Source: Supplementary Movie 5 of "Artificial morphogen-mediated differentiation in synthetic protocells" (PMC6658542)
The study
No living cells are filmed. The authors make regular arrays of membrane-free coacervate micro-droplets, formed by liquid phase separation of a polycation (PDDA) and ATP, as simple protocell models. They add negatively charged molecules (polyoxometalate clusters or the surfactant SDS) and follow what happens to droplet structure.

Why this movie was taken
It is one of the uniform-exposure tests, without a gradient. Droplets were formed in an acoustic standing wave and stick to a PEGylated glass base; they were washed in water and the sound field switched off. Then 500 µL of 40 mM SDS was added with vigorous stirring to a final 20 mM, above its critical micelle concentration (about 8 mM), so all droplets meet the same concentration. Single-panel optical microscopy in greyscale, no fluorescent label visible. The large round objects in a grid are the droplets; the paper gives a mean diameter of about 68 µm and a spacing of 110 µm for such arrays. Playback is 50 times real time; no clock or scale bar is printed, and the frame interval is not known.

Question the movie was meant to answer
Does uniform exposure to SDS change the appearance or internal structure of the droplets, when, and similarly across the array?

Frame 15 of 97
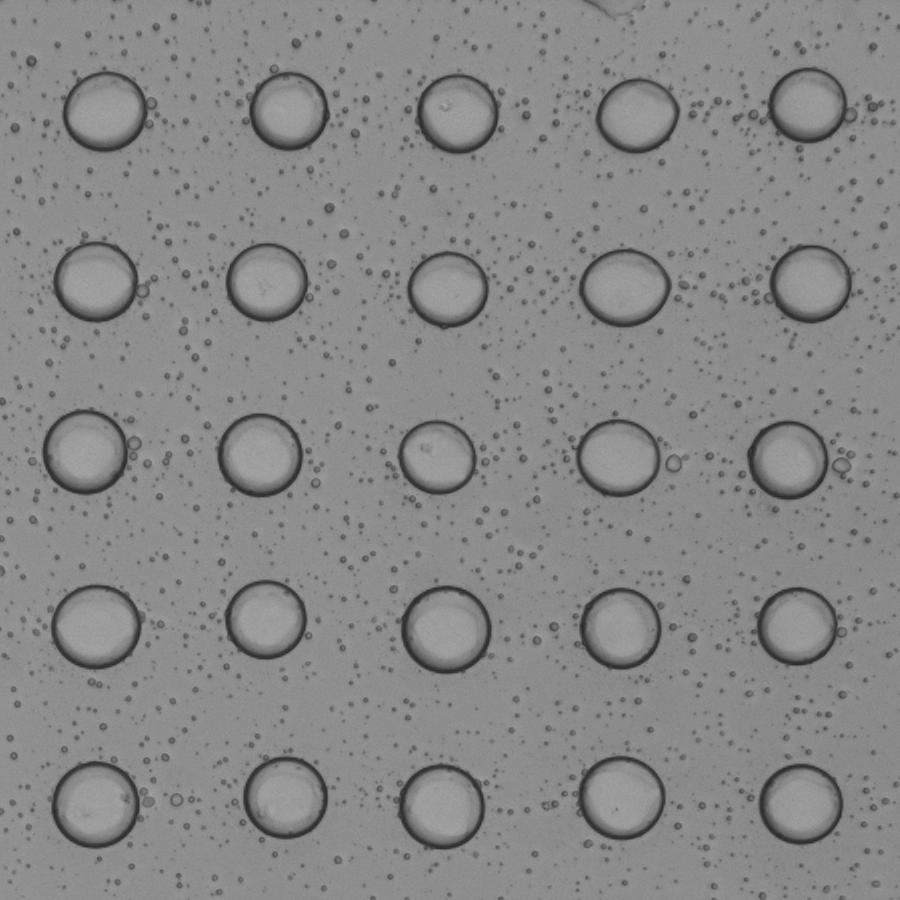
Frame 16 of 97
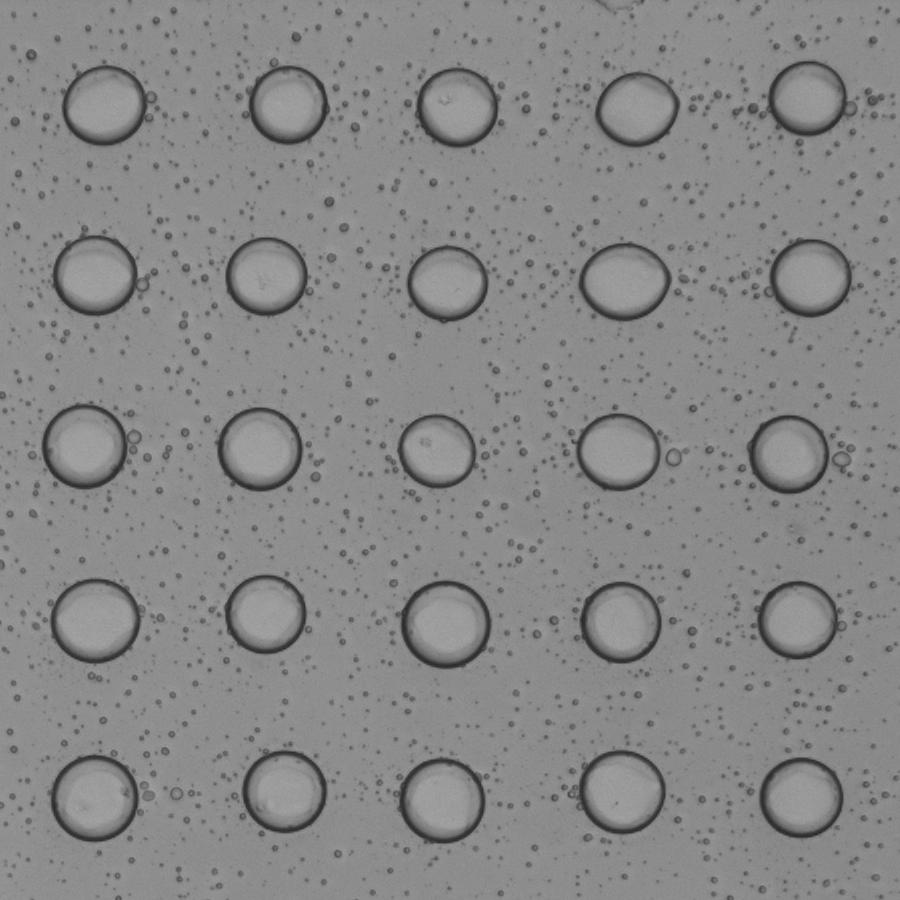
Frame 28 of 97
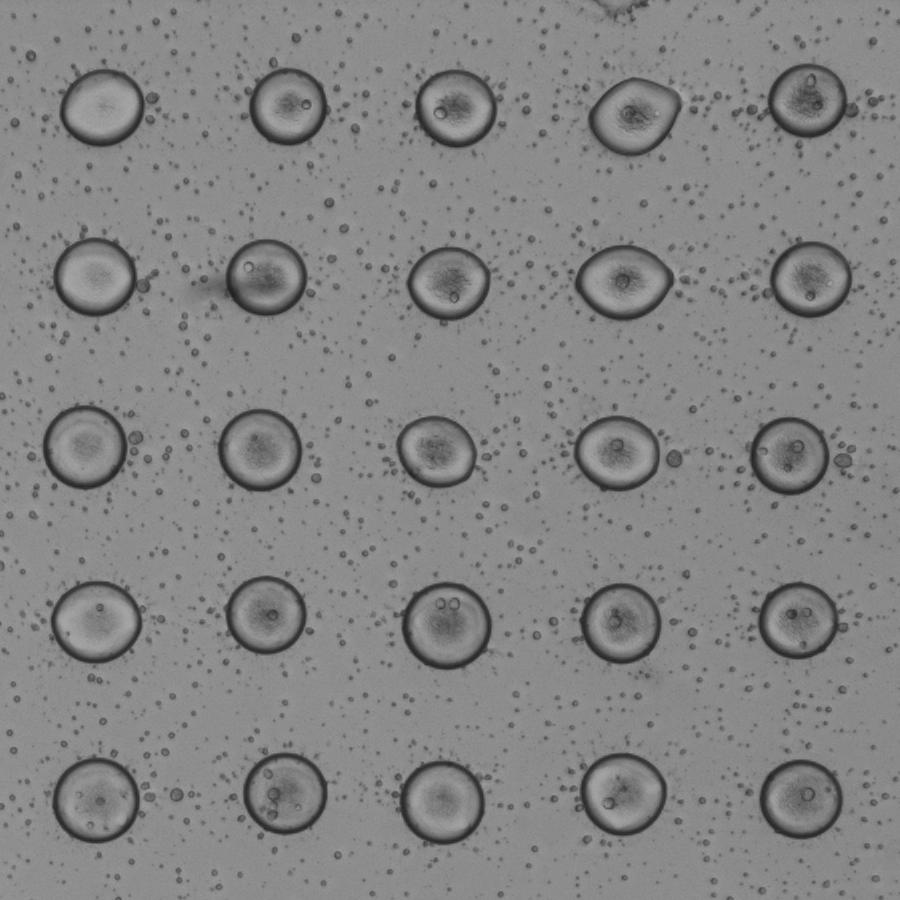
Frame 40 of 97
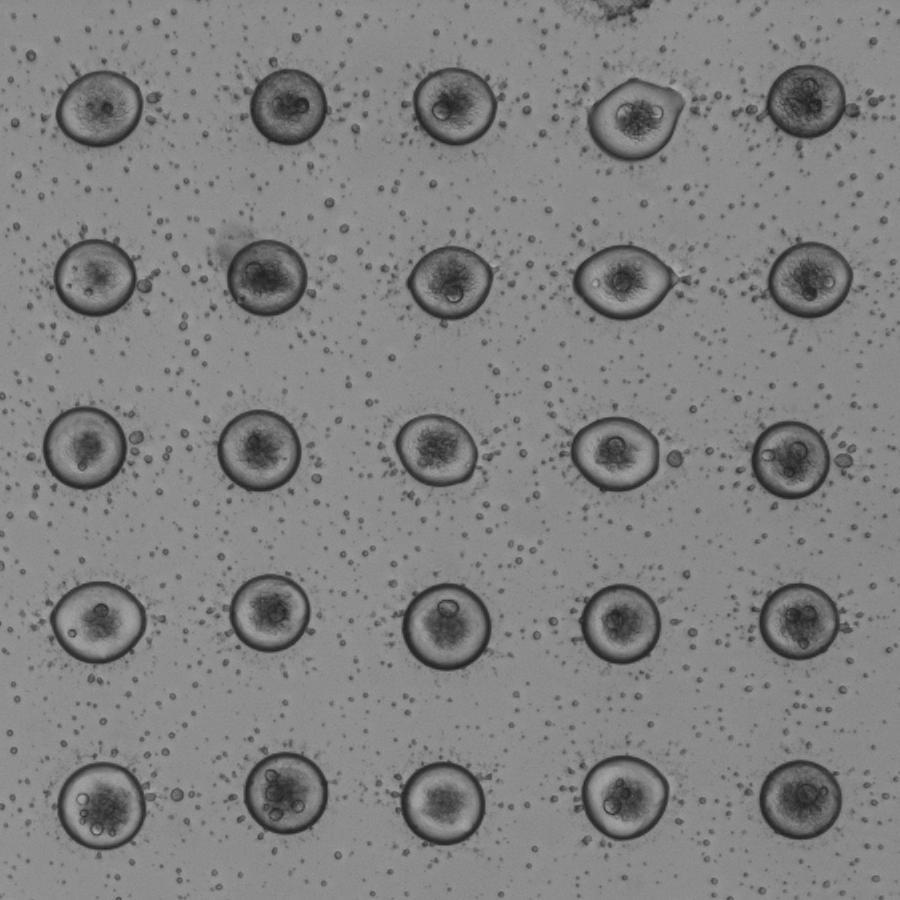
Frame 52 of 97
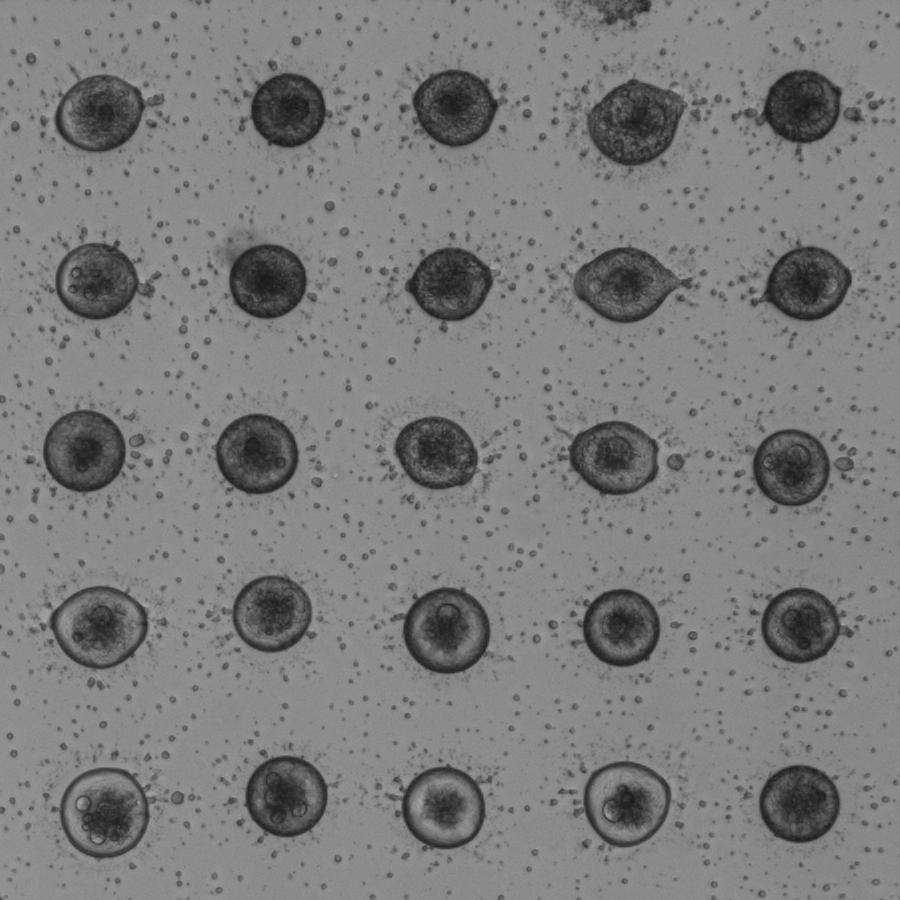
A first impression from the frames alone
Satellites creep outward and a radially streaked fringe builds around each droplet. Seen: after mixing, satellites next to large droplets move away while distant ones hardly move. From about frame 28 fine particles and radial streaks gather in a halo around every droplet, and the halo then stays put. It surrounds each droplet on all sides, so bulk stirring alone does not explain it. Inference: the droplets may act as sources (released ATP, escaping PDDA, counterions) or as SDS sinks, setting up gradients that drive diffusiophoretic, diffusioosmotic or Marangoni flow along the glass. Escaping PDDA meeting SDS outside could precipitate the fringe. This would be a way for one protocell to rearrange its surroundings, which the background does not mention.

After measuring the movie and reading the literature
Small droplets grow tails away from big ones
In one movie in which surfactant was stirred evenly into an array of 25 large artificial-cell droplets, the tiny droplets stuck to the glass near each large one typically lengthened on the side facing away from it, helping to build a fringe about 15 micrometres wide; the cause was not tested.

What is missing comes first: this rests on one SDS movie, no second uniform SDS movie exists, and nothing outside the droplets was chemically imaged. The pattern is seen; its cause is not tested.

Large PDDA/ATP droplets stick to glass amid thousands of satellites a few micrometres wide or less. The first reader saw satellites creep away from the large droplets and a streaked fringe form. Both are there, but the creep is largely a change of shape.

After correcting three stage jumps and a brightness step, satellites near large droplets shift outward from about frame 12-15, shortly after mixing, having hardly moved before. By frame 61 the median shift is 2.6 px (about 1.7 µm) near the edge and 0.06 px beyond 60 px. It is outward for 136 of 136 tracked satellites within 10 px and 99.2% of 253 at 10-20 px, and in the median round 25 of 25 droplets. Centres placed between droplets give the opposite sign, so drift, focus or magnification do not explain it.

Median images of isolated satellites show the inner edge moving 0.5 px and the outer edge 3.5 px (n=124). The outer side darkens by 24 grey levels while the inner side does not, and distant satellites stay unchanged. I did not count tails satellite by satellite. Spots also multiply close in, then farther out, building the fringe. The large droplets keep their radius to frame 61, so they do not push.

Four of four POM movies lack the one-sided outer growth. Two of them, with few satellites, show weak darkening that is stronger on the inner side, and in one a small outward shift accompanies swelling. The SDS gradient movie is too coarse; a still at 10 mM SDS has similar specks.

I infer that each large droplet makes a local gradient, most simply by taking up SDS, so that satellites react on their far side (45%). Against this, the effect falls off about twice as steeply as simple sinks predict, and the fringe follows neither blackening time nor droplet size. Escaped polymer, flow along the glass, or a spreading film remain possible. If any gradient account is right, the paper's 'non-diffusive' condition would not hold within about 15 µm of a droplet.

The passages, Fig. 1 and Supplementary Figs 11-13 that I read do not report this; Fig. 1g shows specks unlabelled. Surfactant gradients moving beads are known. A limited search found no report of coacervates polarising neighbours. Labelled PDDA, inert beads and sparse arrays would decide.

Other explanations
1. PDDA or complex escaping from the large droplet precipitates with SDS (25%, may act with the sink). For: spot density rises close in first, then farther out; short range suits a slow polymer. Against: deposited material should coat inner faces, which do not darken.
2. Diffusioosmotic or Marangoni flow along the glass draws soft satellites into tails (22%). For: some net travel (darkest point 2 px), tails would lie downstream. Phoresis in SDS gradients exists above the CMC; there, negative beads went to lower SDS, which would be inward for a sink, but satellite charge is unknown. At one frame per 5 s free-particle flow cannot be excluded.
3. Thin coacervate or complex film spreading from the contact line (7%). For: short range. Against: droplet radius 41.3-42.3 px through frame 61, though a film too thin to see would escape this.
4. Push by vesicle swelling: against for frames 14-61 (constant radius). It may explain late shifts at gap 1-6 (frames 81-97, radius to 46 px) and the shifts in 2 mM POM.
5. Drift, magnification or focus (about 1%): against, sign reversal at dummy centres, flat far field, one-sided shape change.

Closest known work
Nearest opened: PMC6658542 (source): same droplets and SDS; gradients imposed from outside change droplet form. What is left as new is one-sided growth of small neighbours in a nominally uniform bath.
PMC11100018 (opened, passages): SDS gradients above and below the CMC move negatively charged beads by diffusiophoresis; differs in rigid beads, imposed gradients and no growth.
PMC9910039 (opened, passages; review by the same group): same vesicle conversion; no halo or neighbour effect in those passages.
Not opened: PMC4978282 (soluto-inertial interactions, known here only from a reference list and likely the nearest in concept), PMC11223496 (reaction-driven diffusiophoresis of condensates, abstract only), PMC9824353 (Liesegang-type coacervate membranes, abstract only).

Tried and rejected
Stage jumps and defocus as cause. Droplet swelling as a push before frame 61.
Went against or failed to support my reading: no link of halo timing with blackening or of halo strength with size; decay steeper than 1/r2, models not separable (radial correlation 0.41-0.50 lattice, 0.36-0.49 for an 8 px exponential); 4 of 20 axis/diagonal comparisons reversed.
POM controls were not wholly flat. In 2 mM POM, spots at gap 7-17 px shift outward 0.5-0.66 px while droplets swell, later mixed with negative values near the rim, probably mismatches. In 0.5 and 20 mM POM all sides darken by a few grey levels, often the inner side more (0.5 mM, gap 14-20: outer -1.2, inner -4.6; 20 mM, gap 9-14: outer -4.8, inner -10.7), the opposite polarity, on few satellites (9-35 per near bin). Baseline frames there were picked by eye and may fall after onset.
Inner side at gap 18-26 in the SDS movie lightens by 3.4, consistent with slight travel.
Not run, no calls left: tail count per satellite, a test of whether new spots are tail fragments, and behaviour around the one intermediate droplet.

